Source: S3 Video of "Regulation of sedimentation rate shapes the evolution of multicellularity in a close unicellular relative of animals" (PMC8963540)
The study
The authors work on Sphaeroforma arctica, an ichthyosporean, a close unicellular relative of animals whose life cycle includes a spherical, multinucleate cell called a coenocyte. They passaged ten replicate cultures from one ancestral clone through 56 rounds of selection for fast settling in a tube, then compared single evolved clones with the ancestor.

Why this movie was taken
It compares live cells of the ancestor and three evolved clones with the plasma membrane stained. Four columns, left to right: AN (ancestor), S1, S4 and S9 (clones from three separate evolved populations). Top row: transmitted light. Bottom row: FM4-64, a plasma membrane dye, shown in magenta, same fields. Epifluorescence microscope; one frame every 15 min, 130 frames; the printed clock (hours:minutes) runs from 00:00 to 32:15. Scale bar 50 µm. The culture temperature for this movie is not stated in its caption (the study used 12 or 17 °C).

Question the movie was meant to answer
How do the cells and their plasma membranes change over time in each strain, and do the evolved clones differ from the ancestor, and if so when?

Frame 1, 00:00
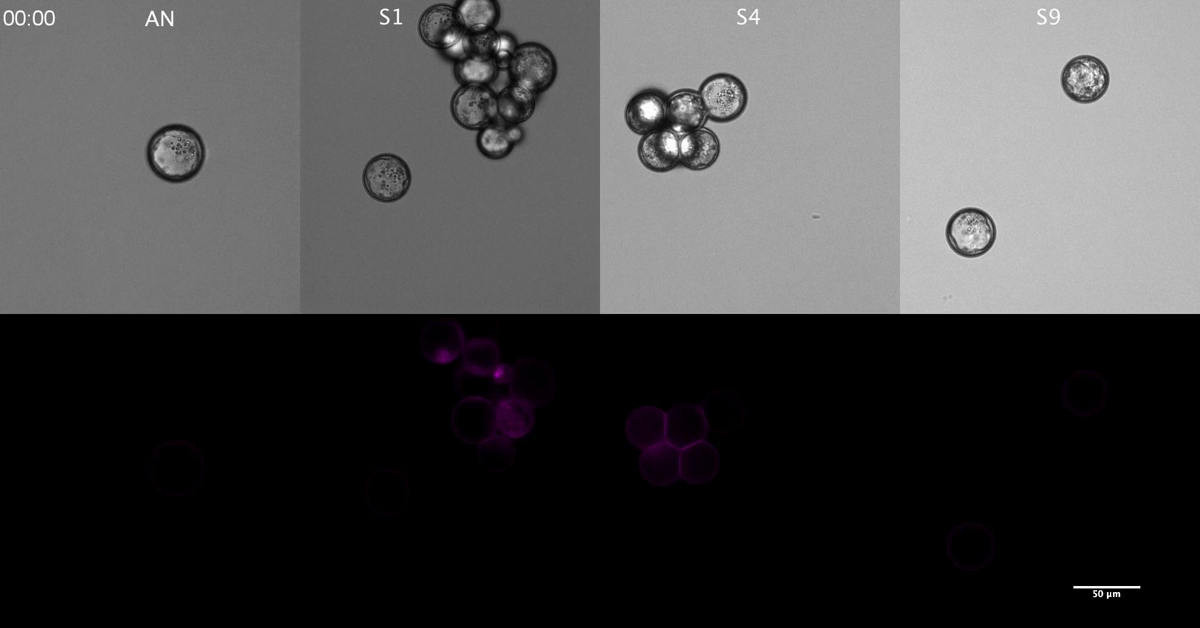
Each sphere is a coenocyte, a single walled cell in which many nuclei share one cytoplasm. In *S. arctica*, earlier work shows that nuclei divide in synchronous rounds without cytokinesis while the cell enlarges. The coenocyte then cellularizes: actomyosin-dependent plasma membrane furrows grow inward between the nuclei, partitioning the cytoplasm into a layer of cells that later separate and are released. FM4-64 fluoresces when it inserts into membrane. Because it reaches the cell from outside, it should report when surface membrane invaginates, and comparing strains asks whether selection for fast settling changed that step or what follows it, such as the separation of daughters.

All four strains appear to be at the coenocyte stage, before cellularization. The focused cells are round, about 35-45 µm wide, with granular contents, and FM4-64 marks only a faint rim with no internal partitions. The nuclei are unlabelled, so their number is unknown. The ancestor is a lone cell and S9 shows two separate cells, whereas S1 has a large clump plus a single cell and S4 a tight cluster. S4 neighbours meet along flattened, brighter borders, probably because two membranes lie side by side there, so these are contacts between coenocytes rather than furrows. One field per strain cannot establish how often each clumps, or whether those cells are sisters that never separated or cells that stuck together later.

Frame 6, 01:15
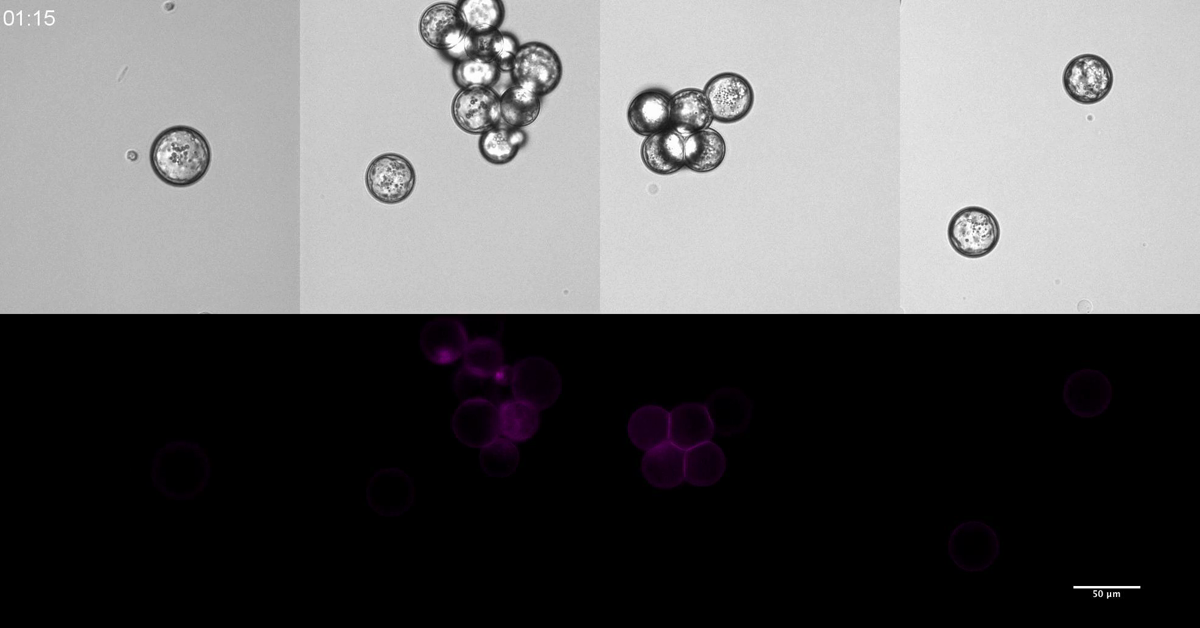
All four strains remain coenocytes, with no sign yet that cellularization has begun: FM4-64 still marks only the outer membrane, and no partition enters the cytoplasm of any focused cell. The isolated cells may be slightly larger, by roughly 1-2 µm in diameter, in the ancestor and evolved clones alike. That would fit continued coenocyte growth, but it is close to the measurement limit. Their dark inclusions, possibly lipid droplets, change arrangement between time points, so the cytoplasm is probably still fluid and undivided. The brighter cell interiors follow a brightening of the whole transmitted-light field and do not indicate a change in cell contents.

FM4-64 becomes a little clearer around the lone cells and the right-hand cell of the S1 clump, most simply because dye is still equilibrating into the surface membrane; added membrane or a small focus change could contribute. The S1 and S4 cells keep the same neighbours, so their contacts are stable over 75 minutes, but this does not reveal how they formed.

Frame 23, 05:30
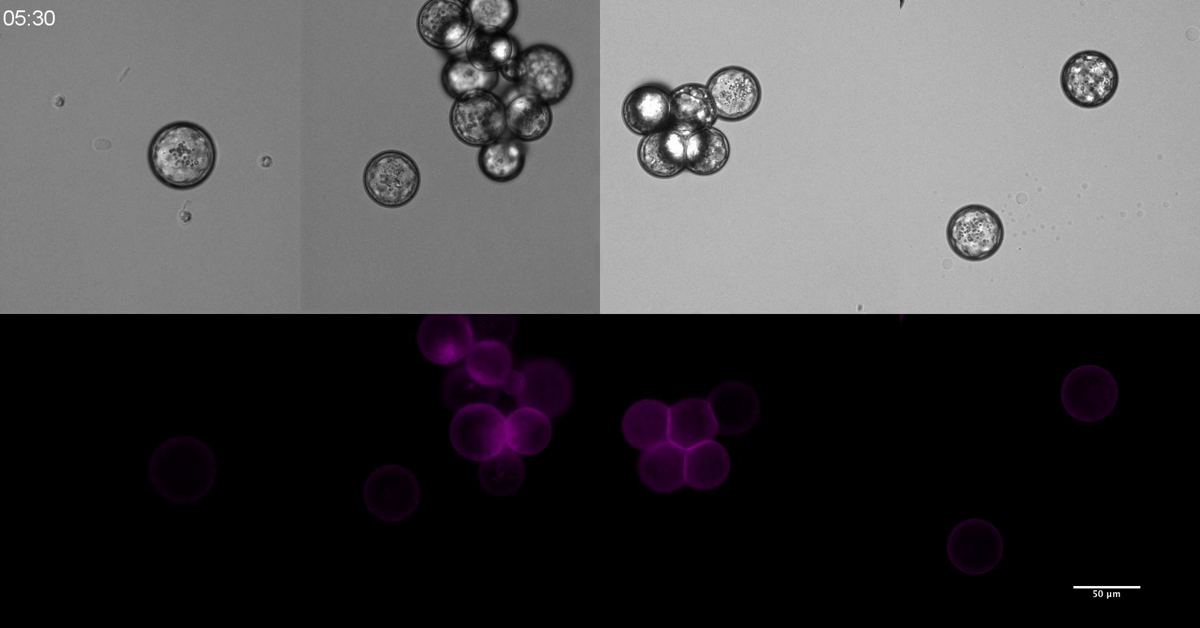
The coenocytes in all four strains are growing, which confirms the slight enlargement suspected earlier. Over about four hours the free cells widen gradually by some 10-14%: the ancestor goes from about 45 to 50 µm, and the lone S1 and both S9 cells from about 37-38 to 42 µm. For spheres this is roughly 40-50% more volume, so the wall and plasma membrane must be expanding together, presumably by secretion of new material. The free-edged S4 cell also grows, perhaps a little less. The count of nuclei cannot be inferred from size, because earlier work in this species found nuclear cycles can be uncoupled from growth.

FM4-64 slowly brightens over the cell surfaces but outlines no internal partitions, so cellularization has not visibly begun. The more diffuse signal could be dye loading, out-of-focus surface or some endocytosis. S4 cells keep their flattened contacts while growing, and the S1 clump shifts slightly but holds together. So far the growth itself does not separate evolved clones from ancestor.

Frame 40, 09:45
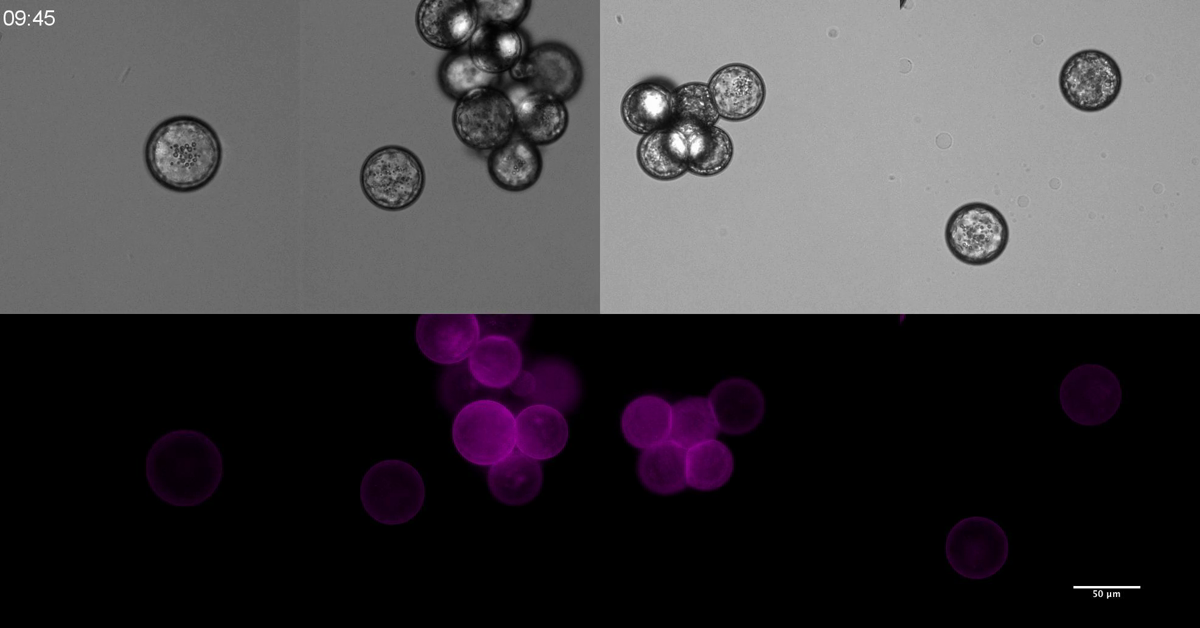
The coenocytes in all four strains have kept growing, but the upper S9 cell is now slowing while the others continue. Over 4¼ hours the ancestor widens from about 50 to 57 µm, the lone S1 cell from 42 to 48 and the lower S9 cell from 42 to 47. The upper S9 cell also reaches about 47 µm, yet nearly all of that gain comes before 08:45, so it has almost reached its final size. The free-edged S4 cell gains slightly less than the ancestor. Sustained growth without division probably needs continued delivery of membrane and wall material to the surface.

FM4-64 brightens over several cells, especially in the S1 clump, but forms no inward furrows or network. The small bright spots inside two lower S1 cells could be internalized membrane or out-of-focus surface. The upper S9 cell exchanges its large clear patches for a finer granular texture as it slows. In the ancestor, other work found that coenocytes stop enlarging hours before they cellularize (PMC6855841), so this cell may be leaving its growth phase ahead of its neighbour.

S1 cells shift as they enlarge, yet the clump holds together. S4 cells also stay attached; their borders look softer, more likely through focus drift than loss of contact. Clumping still precedes any visible cellularization here.

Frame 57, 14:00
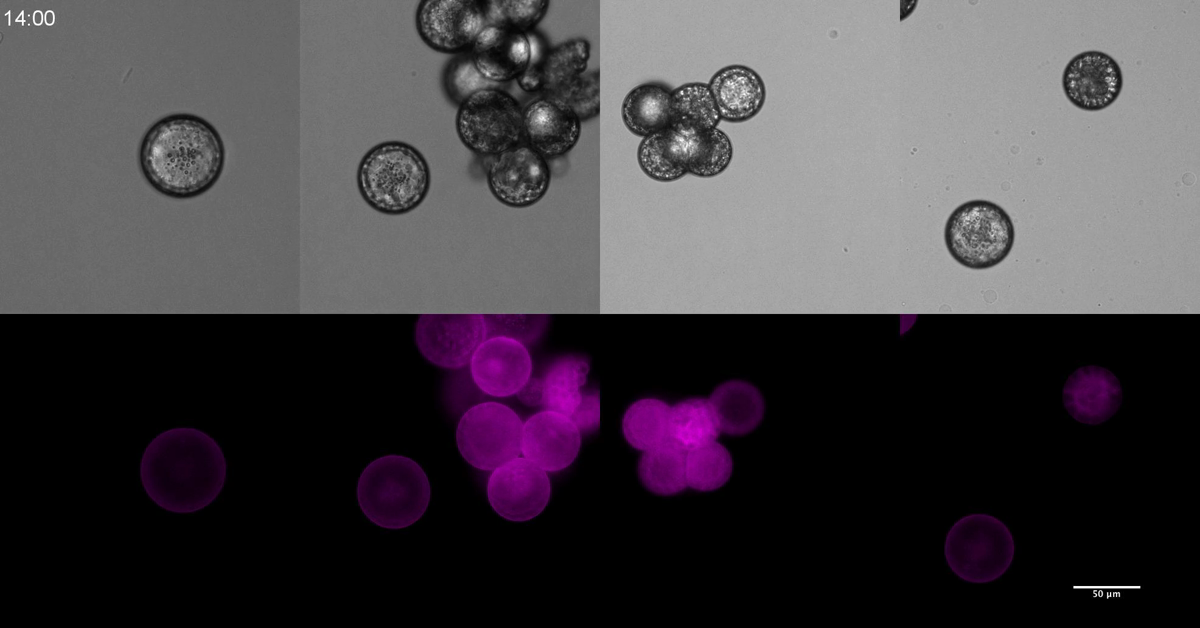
Cellularization has begun in single cells of all three evolved clones, while the ancestor's only cell remains an undivided, growing coenocyte (about 57 to 63 µm). In the S1 clump, one right-hand coenocyte brightens with FM4-64 by about 11:15 and carries a surface mesh from 11:45, the outlines of membrane compartments. It is still a smooth sphere at 13:00, but by 13:15 small rounded units bulge from a lumpy mass. Its wall has probably ruptured within that one interval, exposing daughters that still cling together.

A central S4 cell acquires a bright FM4-64 rosette pattern over the same hours but stays intact. The upper S9 cell stopped enlarging near 47 µm at about 10:00. From 13:15 to 14:00 its FM4-64 signal rises by more than half, its diameter dips by about 2 µm, and bright radial streaks separate dark units along its edge. Together these changes mark membrane growing inward between peripheral nuclei; the dip suggests that the cortex contracts or fluid is lost, though which is unknown. In the ancestor, other work found that furrows take roughly 40 minutes to partition the cytoplasm (PMC6855841), similar to this pace. The S9 neighbour is still growing, to about 52 µm. Timing therefore varies within strains, and one ancestral cell cannot show that evolved clones cellularize earlier.

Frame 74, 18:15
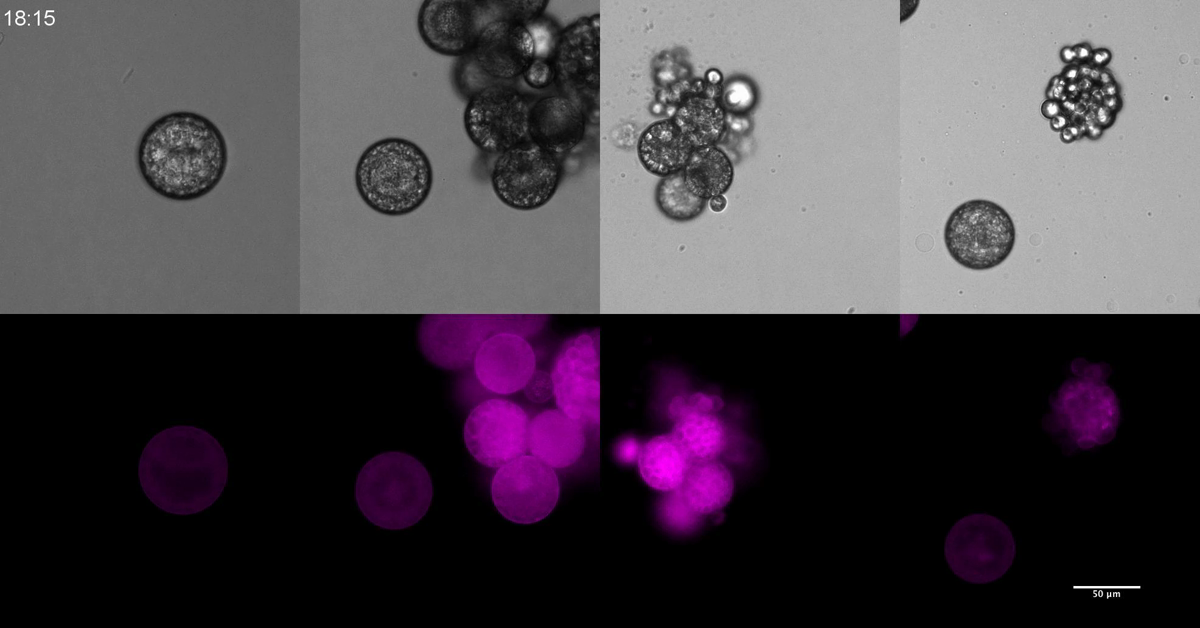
Cellularization now ends in wall opening in S4 and S9, yet most daughters stay together. The upper S9 coenocyte swells back to about 50 µm, its edge becomes scalloped with daughters from 15:15, and by 16:30 rounded cells of roughly 8-12 µm bulge out, about 2½ to 3 hours after furrowing. Swelling daughters probably strain the wall until it yields. The mass still holds together at 18:15, about 60-70 µm across. In S4, an upper coenocyte breaks into small cells between 15:15 and 15:30. In that same interval its free-edged neighbour shrinks abruptly from about 43 to 33 µm, then becomes dented by 17:15 without ever showing a mesh of FM4-64. It has probably lost fluid through damage, perhaps when the adjoining wall tore. A granular body with no sharp outline beside the opened cells becomes intensely FM4-64-positive, possibly spilled or dying cytoplasm whose internal membranes take up dye.

By 17:30-18:15 the remaining S4 coenocytes carry a honeycomb of FM4-64, the membrane boundaries of packed daughters, and a central S1 cell turns mottled. The ancestor, lone S1 and lower S9 cells stop enlarging between about 16:00 and 17:00, and none shows partitions. In the lone S1 cell a dark zone starts to advance inward from the edge, which other work describes as a prelude to cellularization (PMC6855841). Persistent attachment could speed settling, but the ancestor has yet to reach this stage.

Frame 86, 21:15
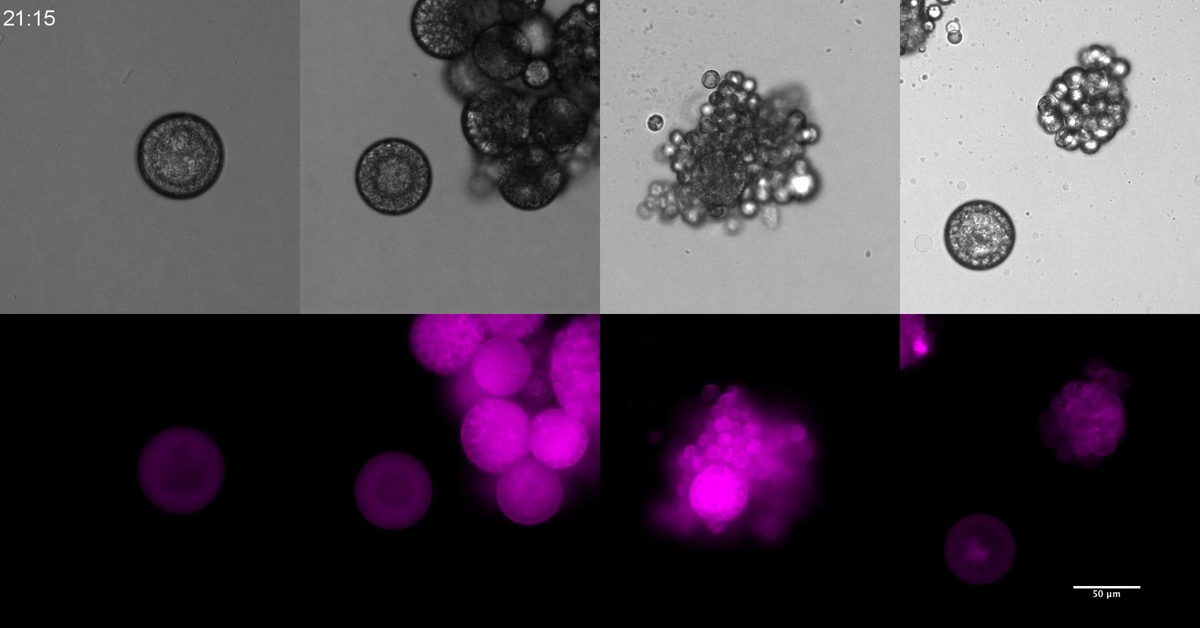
The S4 coenocytes move from partitioned cytoplasm to release of daughters, and the release is abrupt. The remaining ones are still smooth spheres with an FM4-64 honeycomb at 19:30, and by 19:45 several have broken into rounded cells about 9-13 µm wide. The honeycomb had been in place for hours, so partitioning is finished well before release and the wall probably yields suddenly as a separate step. The daughters spread into a mass about 130 µm across, yet only a couple lie free. One intensely stained coenocyte stays round among them, so even touching neighbours are not strictly synchronous.

In S9, another coenocyte at the field edge opens by about 20:15, with one or two loose cells beside it. The older S9 mass still coheres almost five hours after opening, as its daughters enlarge slightly. More S1 coenocytes become mottled with FM4-64, probably furrowing, but those in focus stay intact.

The ancestor, lone S1 and lower S9 cells no longer enlarge, but their cytoplasm reorganizes. A dark zone moves steadily inward, clearest in the lone S1 cell, whose bright core shrinks from about 14 to 11 µm in radius while the cell edge stays fixed; the ancestor's front lies nearer its edge. In other work on the ancestor such a front precedes membrane furrowing (PMC6855841). None of the three yet shows partitions.

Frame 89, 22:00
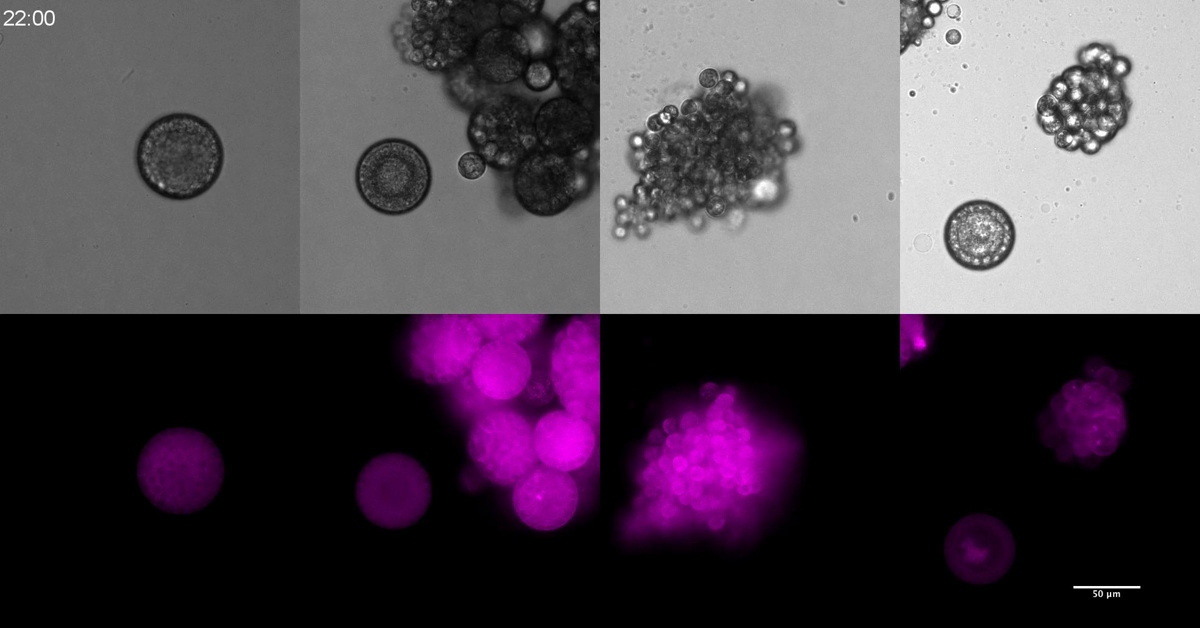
The ancestor starts to cellularize while daughter release spreads through the evolved clones. The ancestor's FM4-64 signal rises by about 40% between 21:15 and 22:00, and a honeycomb of compartments roughly 6-7 µm apart appears at its surface from 21:45. That spacing matches the distance between nuclei measured in this species (about 6 µm, PMC13710129), so the plasma membrane is probably folding in around each peripheral nucleus. Its outline stays smooth and its diameter is unchanged.

S4's last intact, strongly FM4-64-stained coenocyte is round at 21:15, but by 21:30 small rounded cells fill its place, so its wall probably yielded within one 15-minute interval. The new daughters join the existing mass rather than dispersing.

In S1, the upper-left and left-central coenocytes, mottled with FM4-64 beforehand, lose their smooth outlines by 21:45 and expose clustered daughters. The lower neighbour shifts as they open, probably pushed by the expanding daughters. A loose cell about 20 µm wide appears beside them. Small cells have flanked the clump since the start and fresh S1 daughters are much smaller, so it is probably a clump member dislodged by the opening. Adjacent S1 coenocytes remain intact. The lone S1 cell's dark zone keeps closing inward, while the lower S9 cell is little changed. The older S9 mass remains cohesive.

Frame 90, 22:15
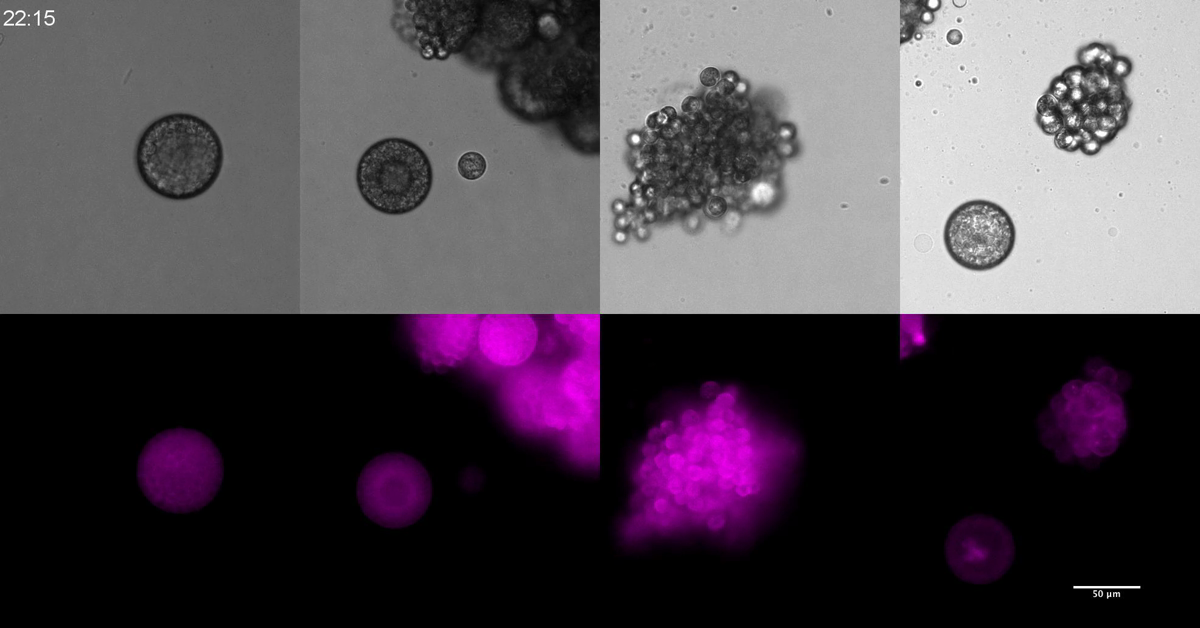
The S1 clump shifts abruptly yet holds together. Within 15 minutes its lower coenocytes swing roughly 40-60 µm up and away from the lone cell and go out of focus, while the opened upper-left mass moves much less. The lone coenocyte and the loose 20 µm cell stay put, so this is not a shift of the whole field, and the loose cell is not attached to the clump. Expanding daughters probably pushed or tipped the clump as walls opened, but defocus hides any new rupture. Rounded daughters still cling to the upper-left mass, and one strongly FM4-64-stained neighbour remains a smooth sphere, so opened and unopened cells travel as one cluster.

The ancestor keeps cellularizing. Its surface honeycomb persists while FM4-64 still rises beneath it, so the mesh looks less crisp because more stained membrane now lies deeper in the sphere. The lone S1 cell is close behind: its dark zone has nearly closed over the centre and its FM4-64 signal starts to climb, with the cell very slightly narrower. The lower S9 cell shows no such rise yet. The S4 and older S9 masses stay cohesive and nearly unchanged.

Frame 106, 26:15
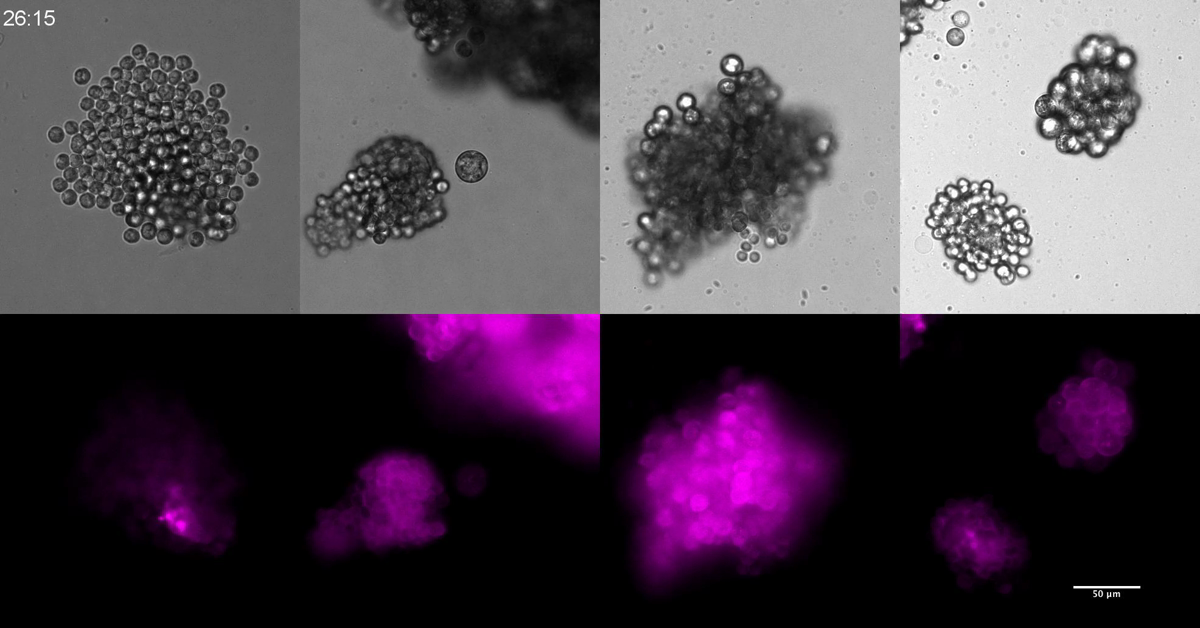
The ancestor completes the cycle, and its daughters separate where most of those in the evolved clones cling. All three isolated coenocytes pass the same steps almost together. Each narrows, most sharply the ancestor (about 65 to 61 µm at 22:30), as FM4-64 rises steeply; the lone S1 cell follows by 22:45 and the lower S9 cell by 23:00. The S1 cell's dark front vanishes at 22:30. This abrupt end of furrowing, called flip in the ancestor, precedes detachment of the new cells (PMC6855841). Each sphere then swells again, which probably strains the wall, and bursts within one interval: S1 by 24:45, the ancestor by 25:15, S9 by 25:30.

The difference comes at that burst. The ancestor's roughly 10 µm daughters cover over three times the coenocyte's area within 15 minutes and more than four times within an hour, as a loose sheet with gaps. The S1 and S9 daughters cover only about twice theirs and remain packed. This points to incomplete separation rather than earlier release, although one ancestral cell is thin evidence. A strong FM4-64 focus persists among the ancestor's daughters, perhaps leftover membrane or a damaged cell.

S4 offers an exception: a refractile body at its edge disappears between 22:45 and 24:00 as about fifteen unusually small cells, some 7-8 µm wide, spill out singly. Its main mass coheres. S1's loose cell grows to about 27 µm.

